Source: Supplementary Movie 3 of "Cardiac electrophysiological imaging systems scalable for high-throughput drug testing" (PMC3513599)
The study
The authors build low-cost optical systems for recording membrane voltage and intracellular calcium in guinea pig hearts and heart slices, and try them out, partly with the calcium channel blocker nifedipine.

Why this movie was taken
It tests a consumer high-speed camera (Casio EX-FH100) for calcium imaging. An isolated, perfused whole guinea pig heart at about 36 °C, in sinus rhythm (not paced), was loaded with the calcium dye rhod-2 (fluorescence rises with calcium) and lit with a green LED. Contraction was suppressed with blebbistatin. No drug test is described for this camera. Single panel: processed, normalized fluorescence in false colour, from dark red (presumably low) through yellow to white (presumably high), with the area outside the heart black. The related figure describes a mostly left ventricular view. Images were spatially median-filtered. Recorded at 240 frames per second (about 4.2 ms per camera frame); the file repeats frames, so its playback rate is uncertain. No clock or scale bar is visible in the frames supplied.

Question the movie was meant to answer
Can this camera detect calcium changes across the heart surface during spontaneous rhythm, and where and when do they occur?

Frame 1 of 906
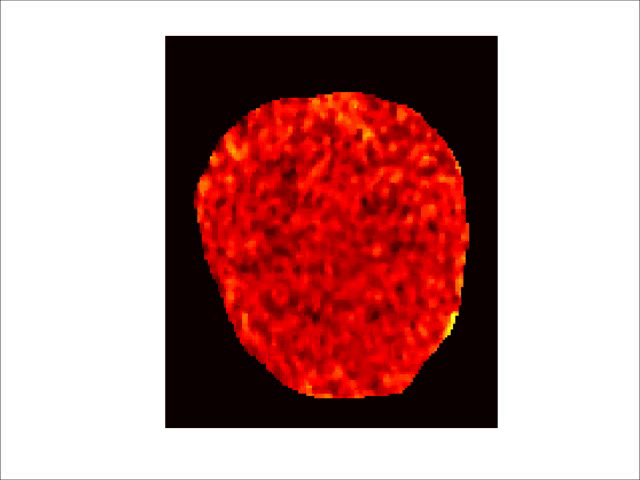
The ventricular muscle of this isolated guinea pig heart is between beats, with its myocytes holding cytosolic calcium low. Rhod-2 fluorescence sits near the bottom of its normalized range over nearly the whole, mostly left ventricular surface, with no coherent region of high calcium or advancing front. One frame cannot separate full diastole from the last of a decline.

In a beating heart, the sinoatrial node sets the rhythm, and the impulse passes through the atrioventricular node and His-Purkinje network into the ventricular wall, then from myocyte to myocyte through gap junctions. Each action potential opens L-type calcium channels, and the small influx triggers ryanodine receptors to release much more calcium from the sarcoplasmic reticulum. SERCA and sodium-calcium exchange then clear it, so the rise is fast and the fall slower. Blebbistatin blocks myosin downstream of calcium, largely uncoupling this cycle from movement.

The fine mottling is probably camera noise smoothed by the filter rather than calcium sparks, which are far too small to resolve here. The brighter patch on the lower margin is probably an edge effect of normalization. The coming beats will show whether sinus-driven transients rise above this noise, and where they appear first.

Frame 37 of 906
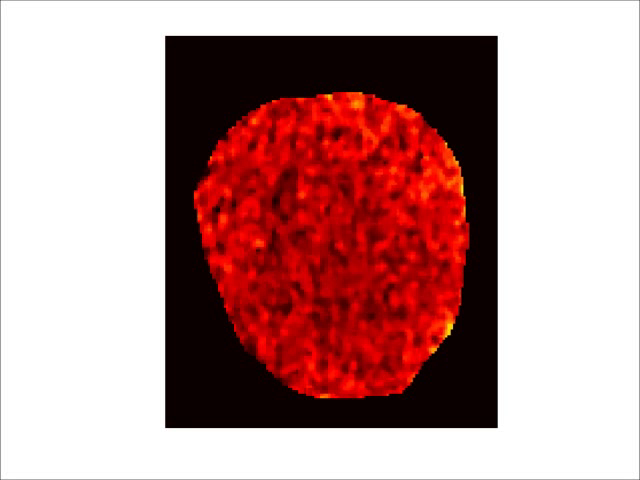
The ventricular myocytes remain between beats, and their calcium is probably still settling toward its diastolic floor. Rhod-2 fluorescence drifts slightly lower over much of the central surface and along one upper shoulder of the heart, with no coherent rise or travelling front. This tilts the earlier uncertainty toward the tail of a decline: SERCA and sodium-calcium exchange would be removing the last of the previous beat's calcium, more slowly as the concentration gets low. The drop is barely larger than the mottling, so dye bleaching or baseline drift could also explain it.

The mottled pattern rearranges without spreading from any point, as expected for noise rather than calcium waves passing between cells. The bright patch on the lower margin stays in place but dims more than the muscle beside it, so it may be an edge effect fed by residual relaxation movement rather than local calcium. A new camera image arrives only about every five file frames, so this stretch covers roughly 30 ms of heart time, short enough to fit within one diastole while the ventricle awaits the next sinus impulse.

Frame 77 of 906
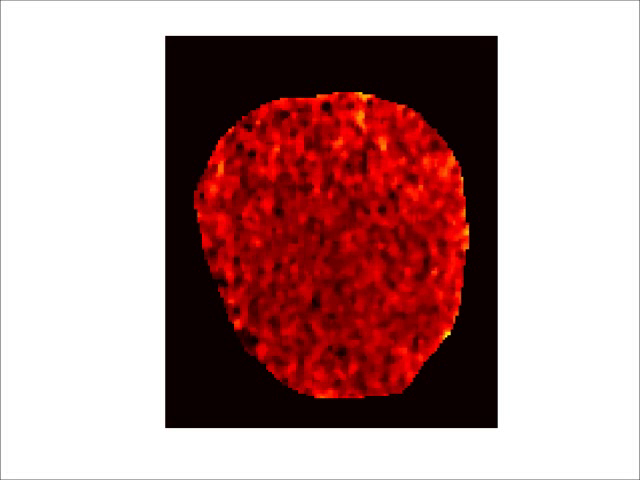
The ventricle is still in diastole, and its myocytes have probably brought cytosolic calcium close to the resting level. Rhod-2 fluorescence slips a little lower again across the central and lower wall, gradually and without a moving boundary. The continued slow fall fits the tail of SERCA and sodium-calcium exchange clearance better than a new beat, which would raise calcium over much of the wall within tens of milliseconds. It remains small against the mottling, so bleaching or baseline drift is not excluded.

The margin, especially one upper shoulder, stays somewhat brighter than the centre. Slower calcium removal there is possible, but dim, obliquely viewed tissue makes normalized values unreliable at the edge, so I would not read it as a regional difference. The isolated bright specks near the base do not grow or recruit neighbouring muscle, so there is no sign yet of where the next sinus beat will break through.

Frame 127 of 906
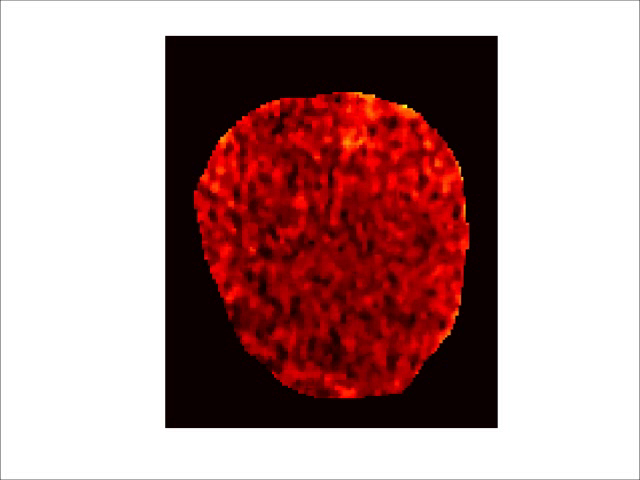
The ventricle has still not fired its next beat, and its myocytes appear to hold calcium at or very near the diastolic floor. Rhod-2 fluorescence over the central and lower wall changes little beyond a slight further dimming in patches, so clearance has probably almost finished.

One small area near the presumed base does differ: the scattered specks noted earlier gather into a brighter cluster that persists but does not spread. Ventricular activation would recruit its neighbours through gap junctions within milliseconds, so this is not a propagating ventricular beat. If atrial tissue lies in view there, an atrial transient preceding the ventricular one is possible, but anatomy is not labelled. The margin of one shoulder brightens by a similar amount over the same time and also recruits nothing, so slow noise or a normalization artefact in dim edge tissue explains both at least as well.

About 105 ms of heart time has passed since the start, counting distinct camera images, so the silence is an ordinary stretch of diastole rather than a pause.

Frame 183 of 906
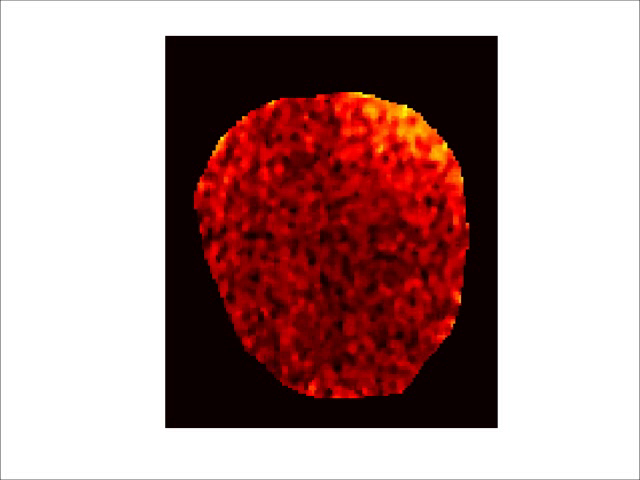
The first coherent calcium rise of the movie is under way, confined to one shoulder of the heart near the presumed base. Rhod-2 fluorescence there builds late in the interval, first along the margin and then across a connected patch extending inward. This growth exceeds the mottling and is unlikely to be a fixed edge effect, so the myocytes there are probably releasing sarcoplasmic reticulum calcium after an action potential. The central and lower ventricular wall stays low or dims slightly, so it has not yet joined.

Two explanations fit. The patch may be left atrial tissue, activated before the impulse clears the atrioventricular node, or basal ventricle activating first. An atrial transient should stay bounded until the ventricle rises separately; a ventricular one should spread on without a pause.

The cluster I noted earlier fades before this rise and lies nearer the midline, so it was probably noise rather than its origin.

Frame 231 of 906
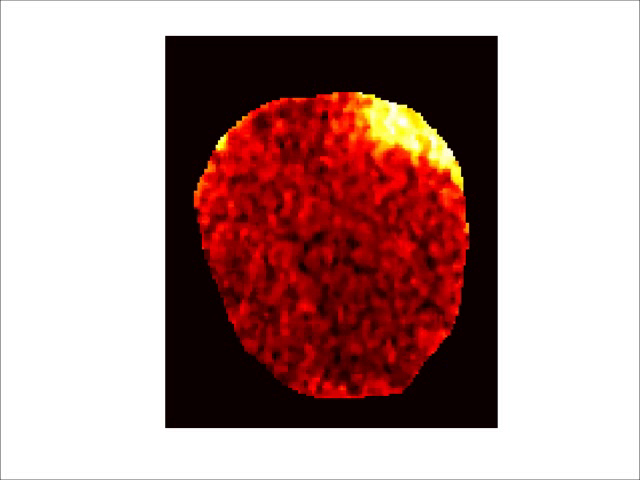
The calcium transient on the basal shoulder reaches its peak and begins to level off, and it has not spread into the ventricle, which favours left atrial muscle, probably the appendage, over early basal ventricle. Rhod-2 fluorescence there climbs steeply in the first half of the interval, then flattens near the top of its range, as expected when sarcoplasmic reticulum release outpaces clearance and then comes into balance with it. The patch keeps a sharp border while the adjoining wall stays low. Continuous ventricular myocardium would pass the impulse on through gap junctions, whereas the fibrous atrioventricular ring insulates atrium from ventricle. For most of this interval the impulse is probably delayed in the atrioventricular node, where conduction is slow.

In the last few images the upper central ventricle and the flank opposite the patch lift very slightly, ending their long diastolic dimming. That may be the first trace of the ventricular transient, although smoothing of the signal over several camera images could make it look earlier than it is.

A small patch on the opposite shoulder also brightens, and could be the edge of the right atrium, though this margin fluctuated almost as much during diastole.

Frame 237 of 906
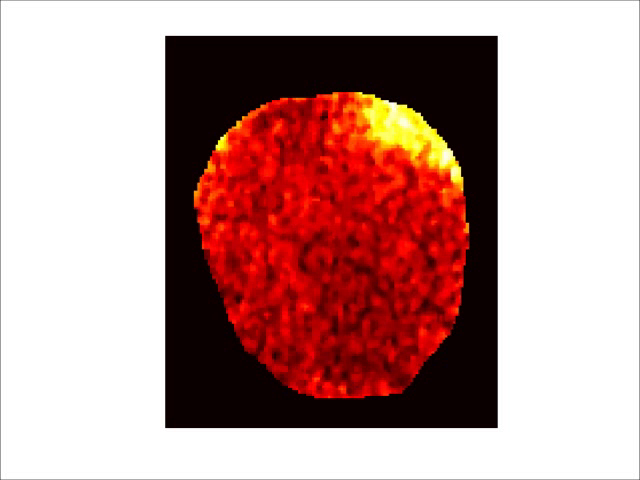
The ventricle is beginning its own calcium transient, so the impulse has probably cleared the atrioventricular node. The faint lift seen just before becomes a rhod-2 rise over most of the ventricular wall, now including lower muscle that had stayed low. The increase is still modest, but its breadth and consistent direction set it apart from the mottling.

The rise does not spread out from the presumed atrial patch. It is clearest on the opposite flank and upper central wall, while the lower central muscle lags. That supports separate atrial and ventricular activation. The broad onset fits Purkinje fibres exciting the inner wall at many sites, with activation then reaching the surface across a wide area, although this step spans only about 5 ms of heart time and smoothing over neighbouring images blurs any front. L-type calcium entry would now be triggering sarcoplasmic reticulum release in these myocytes.

The presumed left atrium stays high but dims slightly, so its clearance may be starting to exceed release.

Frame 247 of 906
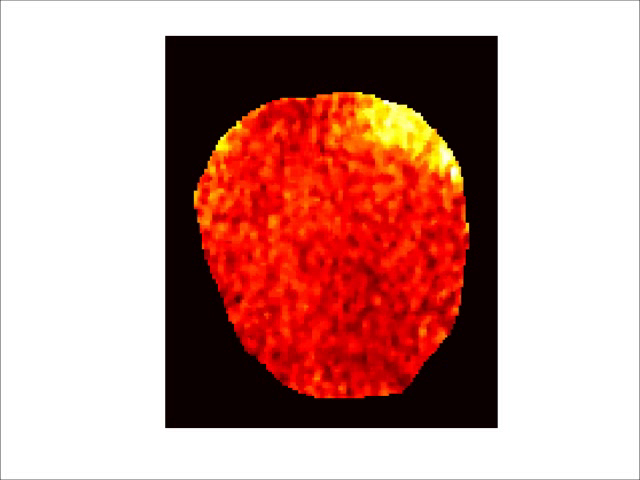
The ventricular myocytes are now well into the upstroke of their calcium transient, as sarcoplasmic reticulum release outpaces removal across the wall. Rhod-2 fluorescence barely changes at first, then climbs over nearly the whole ventricle in the second half of the interval. The upper central wall and the flank opposite the presumed left atrium still lead. The lower central muscle now joins but stays behind, and a band near the basal midline also remains low.

This gradient could reflect later epicardial breakthrough toward the lower wall, or a smaller or slower release there. The low basal band could be outflow muscle, which in sheep hearts activates later than the ventricular free walls (PMC12259691), though the anatomy is not labelled here. The rise has no sharp front, which still fits Purkinje-fed activation, although this stretch is only about 8 ms of heart time and is blurred by smoothing between images.

The presumed left atrium remains high but has slipped about a sixth of its rise below its peak, so its clearance is under way. Its border with the ventricle softens because the adjoining ventricular muscle is rising, so this need not mean conduction across it.

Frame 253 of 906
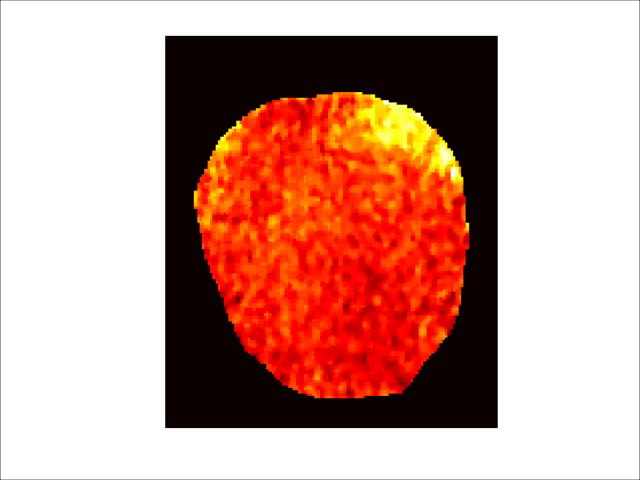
The ventricular myocytes continue to fill with calcium, and sarcoplasmic reticulum release still exceeds SERCA and sodium-calcium exchange removal, because rhod-2 fluorescence rises again over almost the whole wall with no sign of levelling off. The upper central wall and the flank opposite the presumed left atrium keep their lead. The lower central muscle rises too but remains behind, and the basal midline band stays low. The persistent order suggests later activation or slower release in the lower wall, though uneven dye signal and normalization could also set these differences.

Much of the fine mottling keeps its pattern as the muscle brightens, mainly because noise is smoothed across several neighbouring camera images. Individual bright spots are therefore not local release sites, and the true upstroke is probably steeper than it looks.

The presumed left atrium stays high and dims only faintly within about 5 ms, so atrial and ventricular transients now overlap: the atrial myocytes have not cleared their calcium while the ventricle is still loading.

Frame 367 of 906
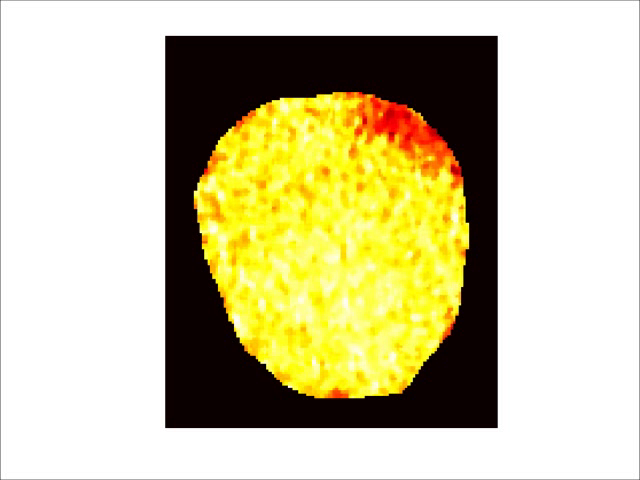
The ventricular myocytes complete their calcium upstroke, hold a broad peak and start to decline, while the presumed left atrium empties. Ventricular rhod-2 fluorescence climbs steeply early on, peaks a little after mid-interval, then slips slightly, mainly in the upper wall. Release first outpaces SERCA and sodium-calcium exchange, then roughly balances them; the long guinea pig action potential plateau, with continuing L-type entry, probably helps sustain the peak.

The lower central muscle lags during the upstroke, then catches up and stays high longest. That order favours later activation there over weaker release, although normalization hides true amplitudes.

The atrial patch has lost more than half of its rise by the time the ventricle peaks and about 70% by the end, which strongly supports separate atrial and ventricular transients. It falls fast at first and then slowly. Atrial muscle has shorter action potentials and calcium transients than ventricular muscle in guinea pig strips (PMC10650485), but its earlier start also contributes. The opposite shoulder's margin instead climbs with the ventricle and then dims, so most of its signal is ventricular or motion at the edge, which weakens the right atrial reading. The lower-margin patch, bright in diastole, is now darker than the muscle beside it, suggesting an edge artefact, perhaps from residual motion.

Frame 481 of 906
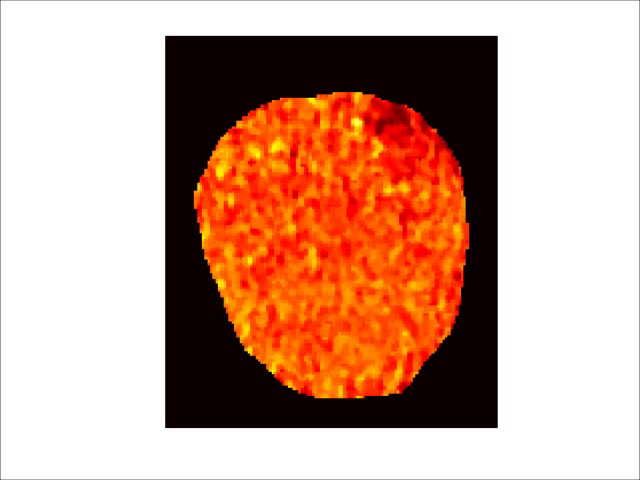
The ventricular myocytes are now clearing their calcium, with removal by SERCA and sodium-calcium exchange exceeding release across the whole wall. Rhod-2 fluorescence falls slowly at first, then faster, reaching a low-to-middle level without yet returning to the diastolic floor. This accelerating fall is what repolarization would produce: as the plateau ends, L-type entry stops and the exchanger favours calcium extrusion. Voltage is not recorded here, however, and partial dye saturation could also flatten the early decline.

The upper and central wall falls first, while the lower central muscle stays higher for most of the interval before the difference nearly disappears. Muscle that rose late is thus also clearing late, which supports delayed activation, although regional differences in action potential duration or SERCA activity could contribute.

The presumed left atrium finishes a slow tail of clearance, losing most of the third of its rise that remained and ending close to its floor. It shows no new rise, so the next sinus beat has not visibly reached it.

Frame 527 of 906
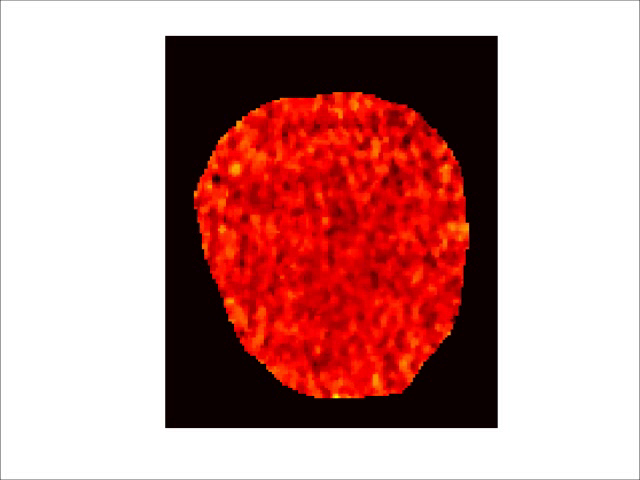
The ventricular myocytes bring their calcium most of the way back to diastolic levels, and the rate of fall is now slowing. Rhod-2 fluorescence drops quickly across the whole wall in the first half of the interval, then more gradually. This completes the S-shaped decline begun earlier: once release has largely stopped, SERCA and sodium-calcium exchange remove less calcium per unit time as its concentration falls.

The lower central muscle loses the last of its excess and becomes as low as the rest, so the delay seen at the upstroke is no longer visible. The flanks stay slightly brighter, as in the previous diastole, which points to edge normalization.

The presumed left atrium stops standing out, partly because the ventricle has fallen to meet it, but its darkest part also lightens slightly at the end. That could be the start of the next atrial transient, though noise or baseline recovery fits equally well. No ventricular rise is visible.

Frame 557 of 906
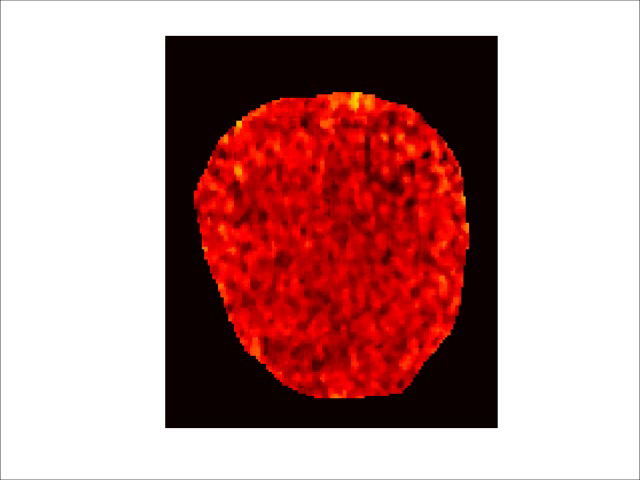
The ventricular myocytes are finishing their return to diastole, with SERCA and sodium-calcium exchange probably removing the last of the beat's calcium. Rhod-2 fluorescence falls gradually over nearly the whole wall, most clearly in the central and lower muscle, without a moving boundary. The slow fall continues the tail of the decline and brings the ventricle close to its level before the beat, so the transient is a reversible cycle rather than baseline drift.

Neither shoulder shows a coherent rise, so the slight lightening I noted in the presumed left atrium was probably noise or baseline recovery, not a new atrial transient.

A small cluster on the basal midline margin brightens steadily and persists but does not recruit neighbouring muscle. The cluster seen before the first atrial rise lay a little deeper in from the edge and stays dim now, so this is not the same spot lighting up again. Because this one sits on the rim and grows as the heart relaxes, residual motion at the edge is the likelier cause, although early atrial activity is not excluded.

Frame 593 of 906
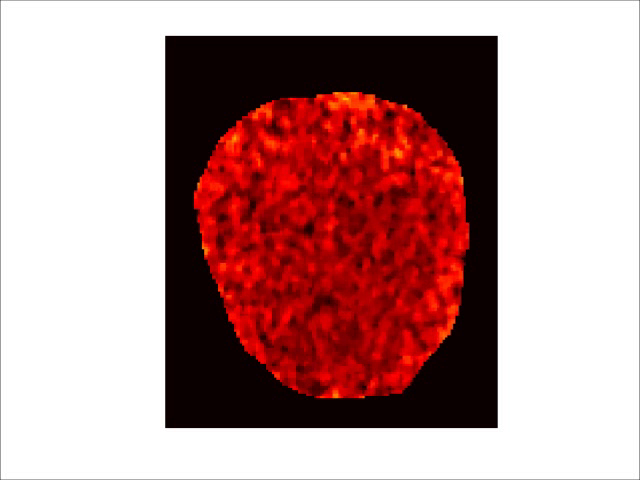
The ventricular myocytes are settling into diastole, and the presumed left atrium is quiet too. Rhod-2 fluorescence slips a little lower across the central and lower wall, gradually and without a front, as expected when SERCA and sodium-calcium exchange work against an already low calcium concentration.

The atrial shoulder as a whole dims slightly along with the ventricle. A few patches toward its midline end lighten while others darken, so the pattern is rearranging rather than rising together. A new sinus impulse would lift the whole patch steeply, as in the first beat, so no atrial activation has begun.

The basal midline cluster persists but loses its brightest points and recruits no neighbouring muscle. That weakens the idea that it is early atrial activity and leaves an edge or motion effect more likely.

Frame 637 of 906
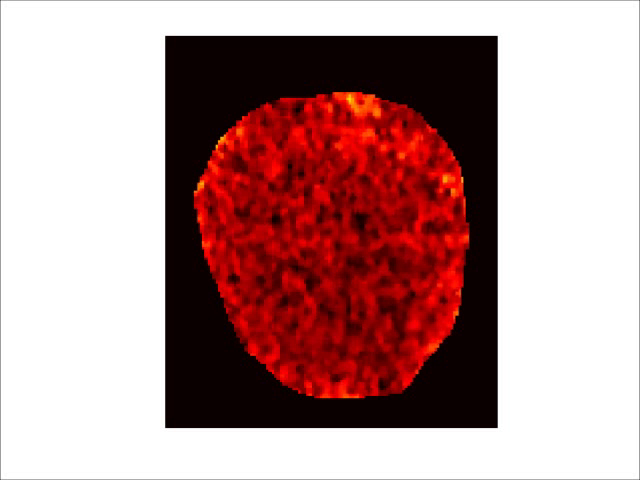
The ventricular myocytes remain in diastole, and the presumed left atrium stays quiet with them. Rhod-2 fluorescence dims slightly more across the central and lower wall, gradually and without a front, so SERCA and sodium-calcium exchange are probably removing the last excess calcium, although slow baseline drift could contribute to so small a change.

Neither basal shoulder forms a connected bright area. Scattered bright spots persist or fade there without joining, and the average over the atrial shoulder barely changes, as expected for noise on a resting baseline. A small spot brightens late at one flank's margin but recruits no neighbouring muscle, as conducted activation would.

The basal midline cluster changes shape but does not gain brightness and stays confined, which still fits an edge or residual motion effect better than an origin of the beat. Several successive images are almost identical, because this stretch holds only about nine distinct camera images, roughly 37 ms of heart time, so the wait need not mean a sinus pause.

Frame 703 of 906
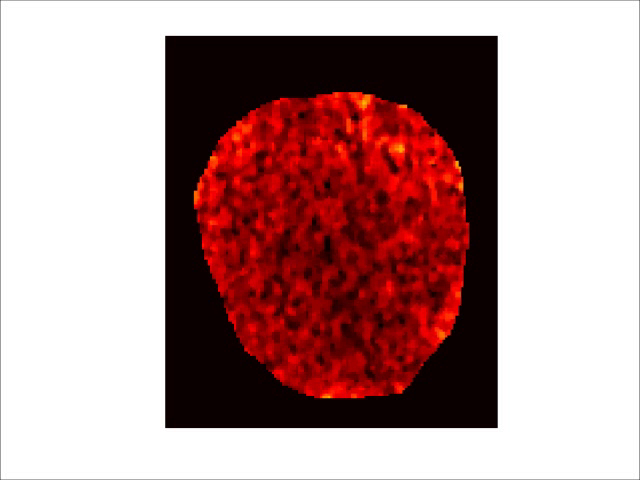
The ventricular myocytes are still in diastole, now probably close to their calcium floor. Rhod-2 fluorescence dims only marginally, mostly in the central and lower wall, leaving the low centre and slightly brighter flanks also seen before the first beat. SERCA and sodium-calcium exchange would have little excess left to remove, though slow baseline drift could account for so small a change.

The basal midline cluster shrinks and fades, then partly returns, without passing activity to its neighbours, so it probably reflects slow relaxation motion or an edge effect rather than the origin of a beat. Along one basal shoulder, marginal spots brighten and then fade, as noise would. On the other, the presumed atrial shoulder, a small spot brightens late and the average over the patch turns up slightly in the last few images. This could be the very start of the next atrial transient, but it is no larger than earlier diastolic fluctuations and the surrounding muscle does not join in as a connected patch.

No clear atrial or ventricular transient has therefore begun, and the heart appears to be waiting for its next sinus impulse or just receiving it.

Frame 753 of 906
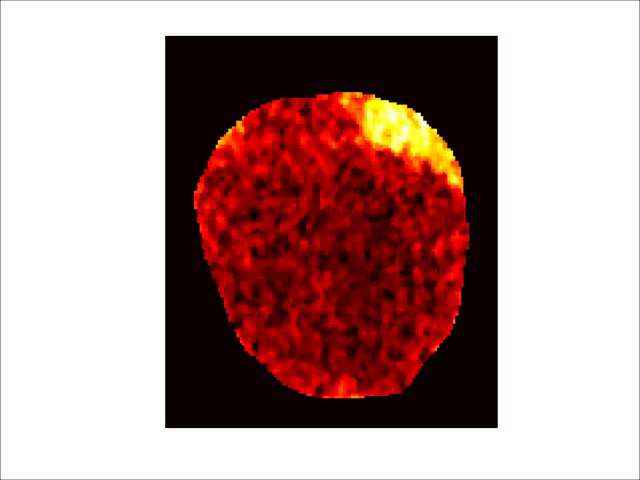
The next sinus beat has reached the presumed left atrium, whose myocytes go from diastolic calcium to near the top of the rhod-2 range while the ventricle stays low. The rise is weak at first, then steep, and slows toward the end as calcium removal begins to catch up with sarcoplasmic reticulum release. The whole patch brightens almost together, with no front resolved, and fills the same sharply bounded area as before. This recurrence strengthens the atrial reading and argues against a chance artefact. The opposite shoulder's margin brightens again too, more weakly, which keeps right atrium at the edge possible.

The late spot on this shoulder now lies inside the patch, so it may have been an early sign of the rise, though noise is not excluded.

The ventricular wall dims slightly, so the impulse is probably still delayed in the atrioventricular node. The two atrial upstrokes lie about 540 file frames apart. With one camera image per five file frames, that is a cycle of about 0.45 s, or roughly 130 beats per minute.

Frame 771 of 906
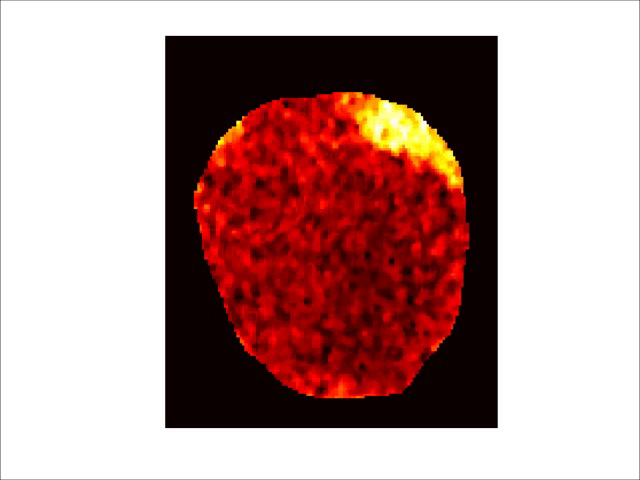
The ventricular myocytes are probably starting their second calcium transient, so the sinus impulse appears to have crossed the atrioventricular node again. Rhod-2 fluorescence barely changes at first, then rises slightly in the second half of the interval over much of the wall, reversing the long diastolic dimming. The rise is small, but its breadth sets it apart from the mottling. The flank opposite the presumed left atrium and the upper central wall lead, while the lower central muscle lags, as in the first beat. A repeated order favours a stable activation route over chance noise, although fixed differences in dye signal could contribute.

The presumed left atrium holds near its peak with its border intact, so release and removal there are roughly balanced. The ventricular onsets lie about 540 file frames apart, about 0.45 s, matching the atrial spacing. Each atrial transient has thus been followed by a ventricular one after a similar delay, consistent with one-to-one conduction, though two beats are few.

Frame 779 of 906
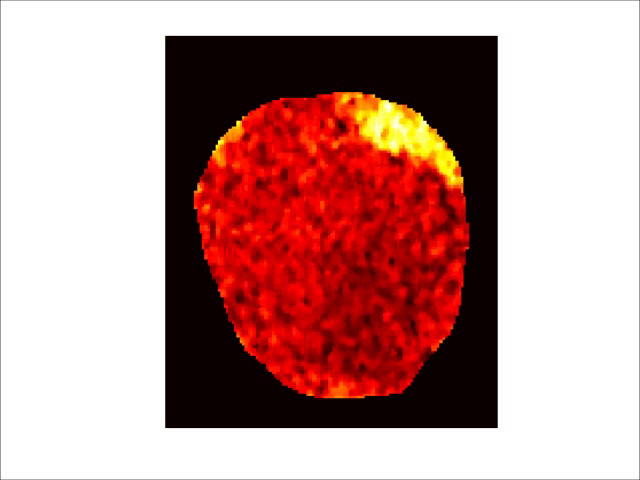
The ventricular myocytes have entered the upstroke of their second calcium transient, which confirms the onset I called probable: sarcoplasmic reticulum release now exceeds removal over much of the wall. Rhod-2 fluorescence is already slightly higher one file frame into the interval and clearly higher by its end, most strongly on the flank opposite the presumed left atrium and in the upper central wall. The lower central muscle and the flank below the atrial patch rise less.

The muscle nearest the active atrium is thus not the first to rise, which argues again for entry through the conduction system, not across the atrial border. The gradient matches the first beat, so it probably reflects a stable activation sequence, although regional differences in release speed or dye signal could produce it too.

The presumed left atrium stays high but dims slightly in its central and midline parts, probably the start of calcium clearance, as at the same stage of the first beat.

